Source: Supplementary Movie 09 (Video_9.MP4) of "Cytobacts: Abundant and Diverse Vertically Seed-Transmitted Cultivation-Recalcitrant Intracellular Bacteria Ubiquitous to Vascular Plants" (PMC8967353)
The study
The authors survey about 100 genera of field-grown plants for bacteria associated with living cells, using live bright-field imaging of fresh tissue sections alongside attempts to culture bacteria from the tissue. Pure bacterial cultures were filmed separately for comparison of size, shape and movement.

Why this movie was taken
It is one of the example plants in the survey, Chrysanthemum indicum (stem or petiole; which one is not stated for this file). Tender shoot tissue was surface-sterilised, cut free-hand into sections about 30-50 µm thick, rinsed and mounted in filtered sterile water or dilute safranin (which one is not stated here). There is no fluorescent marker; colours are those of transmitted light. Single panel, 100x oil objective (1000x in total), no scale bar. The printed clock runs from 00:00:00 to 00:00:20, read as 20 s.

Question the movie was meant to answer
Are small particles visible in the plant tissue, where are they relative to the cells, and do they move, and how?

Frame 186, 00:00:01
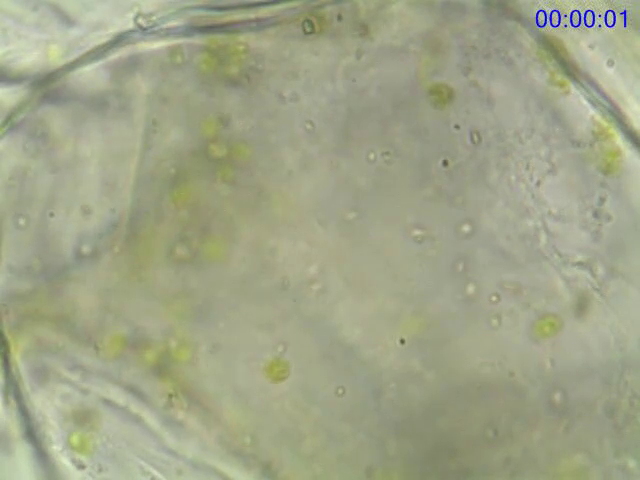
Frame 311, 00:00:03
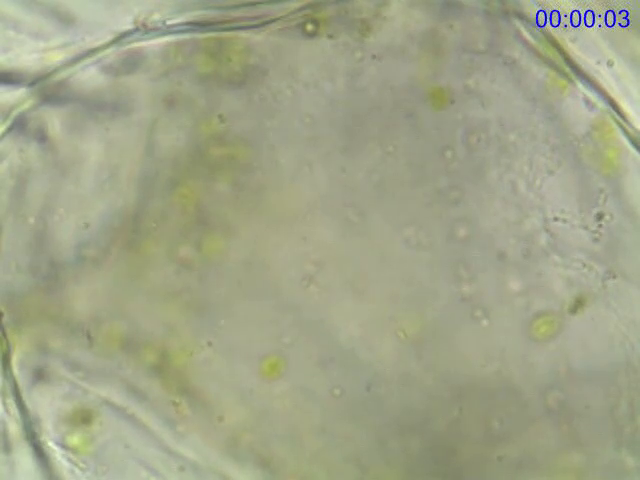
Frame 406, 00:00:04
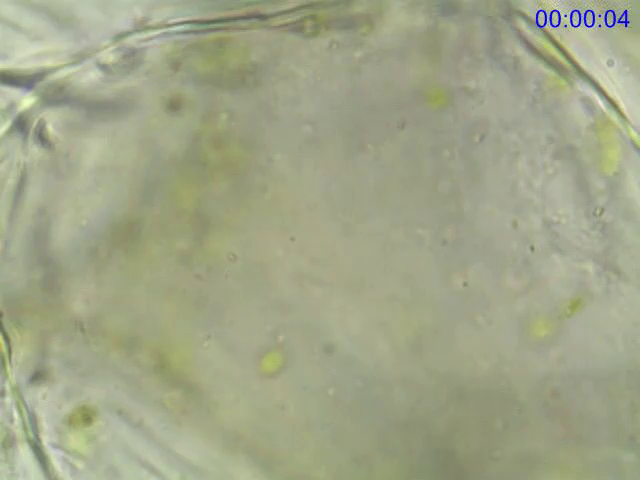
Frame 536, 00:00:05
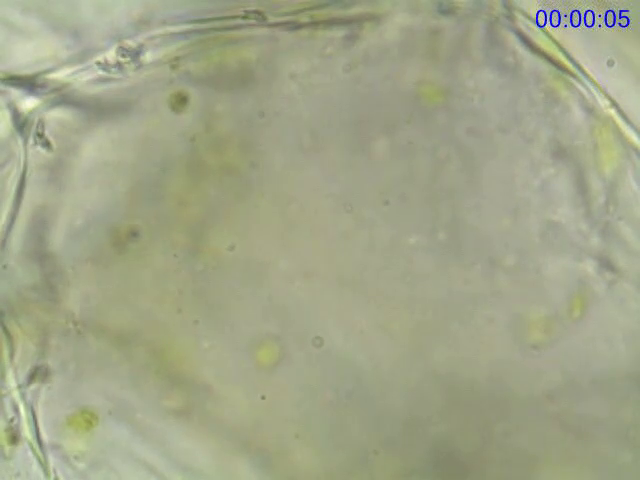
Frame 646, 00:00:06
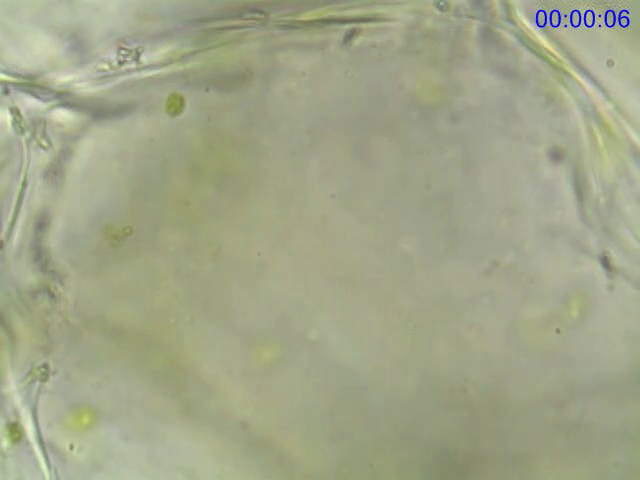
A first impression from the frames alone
A second green body drifts the same way as the lower-central chloroplast while the chloroplast beside it stays put. Frames: between about 1 s and 12.5 s the small green body near the right wall ends roughly 5-6 um closer to the upper wall and slightly leftward (taking chloroplasts as 5 um). The lower-central chloroplast moves about 6 um in the same direction over the same period. The lower-right chloroplast, only about 8 um from the small body, hardly moves, and neither does the wall, so stage drift cannot explain it. The summary says nothing shares the lower-central chloroplast's drift, and this weakens that statement. Established: a free 3-5 um body in water should diffuse only about 2-3 um in this time. Inference: selected plastids may still be carried by residual actin-based transport, or they may lie in a thin layer of local flow. Caveat: the body is out of focus from about 7 to 10 s, so its identity across that gap is assumed.

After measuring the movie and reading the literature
Two loose chloroplasts drift alike, not in step
In one cut chrysanthemum cell two of seven tracked chloroplasts end up clearly displaced the same way while a neighbour stays put, but mostly at different times and without matching steps, so random jostling of freed chloroplasts, perhaps with a weak slow drift, explains it better than selective transport.

Tests that cannot be run on this file come first: no inhibitor, tracer beads or fixed focus, and one cell. The cause is therefore inferred.

Seen: the displacement. The operator focuses away and back, so I compared frames of the same focal plane, matched on static wall structure; walls agree within 1.7 px. The small green body moves about 20 px towards the upper wall and 8-11 px left. The lower-central chloroplast moves 29 px up and 7 px left, the lower-right neighbour 3.5 px. With chloroplasts of 4-5 um the two shifts are roughly 3-5.5 um. The small body is lost from about 765 to 1001, but a matching body is there on both sides, so it is probably the same plastid. Stage drift is excluded, and a focus artefact is unlikely.

The reading as joint transport is not supported. Up to frame 680 the central plastid climbs 18 px and the small one 4; from 680 to 1120 the small one climbs 16 and the central about 6. Their steps are not positively correlated at 0.2, 0.4 or 1 s, though this test is blind to steady common drift. Three of seven tracked plastids move partly downwards, and the 'still' neighbour jiggles too. Mean-square displacement is near-linear in seven of seven. The central chloroplast appears to tumble. The size of the jitter suits a roughly 4 um sphere in watery fluid (inference, Stokes-Einstein). Movie 8's chloroplasts jitter at least 30 times less, so this is not tracking noise. The simplest account is that sectioning freed these plastids and they wander largely independently.

Several measurements speak against a purely diffusive account. Both net shifts are large for their diffusion estimates (P 0.001-0.04). Independent diffusers rarely give two such shifts (0.2-0.8%, criteria set after seeing the data). Four of seven headings are upward, one of only 3.5 px. The two drifters rise together in five of eight windows. Some late segments bend above linear. I therefore lower independent wandering to about 65% and give weak slow flow about 28%. Active transport remains possible but has no specific support.

The source text that I read does not mention plastid movement in this plant; it attributes motility to cytoskeletal disruption during cutting. The same group earlier reported plastids displaced, possibly after cytoskeletal disruption, in grape cells, and Brownian chloroplasts are reported in dying lace-plant cells. The phenomenon is ordinary. The correction is narrow: in this one cell several plastids are loose, so two similar net paths are not evidence of directed transport.

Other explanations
1. Brownian motion plus a weak slow flow in part of the cell, perhaps driven by the oil objective (about 28%). For: excess net shifts, 4 of 7 headings upward, both drifters up in 5 of 8 windows. Against: 3 of 7 plastids go down, the neighbour about 43 px away hardly moves (it could be tethered), timing differs, no reversal when focus reverses. Untested: no beads.
2. Residual actin/myosin transport of selected plastids (about 5%). For: only the net paths. Against: near-linear displacement growth, tumbling, no shared steps. Untested: no inhibitor.
3. Focus or parallax artefact (about 2%). Against: matched planes keep the shift.
4. A different plastid after the gap (about 10%, separate from the above). Against: same look and depth, nearby positions (y about 302 at 661, 294 at 1037).
5. Stage drift: excluded.

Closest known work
Nearest: PMC7912260 (passages opened), same group, grape cell cultures: 'plastids and mitochondria showed displacement in the bacterial current, possibly after the cytoskeleton disruption'. Same: plastids displaced after disruption. Differs: cultured cells, no tracking in the passages read, a bacterial-current explanation.
PMC3466136 (passages opened): lace plant; chloroplasts undergo Brownian motion in the vacuole. Differs: programmed cell death, not sectioning.
PMC4038436 (passages opened): banana; plastids and mitochondria stationary, small particles motile, motility persisting in latrunculin B (cultures, protoplasts). Differs: plastids move here.
PMC4853393 (passages opened): actin-based chloroplast movement at the plasma membrane; background for rival 2.
Left as new: only the tracking numbers from one cell.

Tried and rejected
Stage drift (wall registration). Focus parallax (matched planes). Chroma tracking through 700-1025 (signal at noise). The right-wall (-22 px) and lower-left (24 px) jumps in a check, judged tracker switches; those two bodies are not among the seven. Overlapping-window correlations (mixed signs, from -0.77 to +0.66, too few independent samples), replaced by non-overlapping steps with permutation. Movie 7 tracks (jumps). The small body after about 1300 (hidden by fibres). Movie 8's fixed focus was not verified, so its noise floor may be lower than in Movie 9, where focus moves.

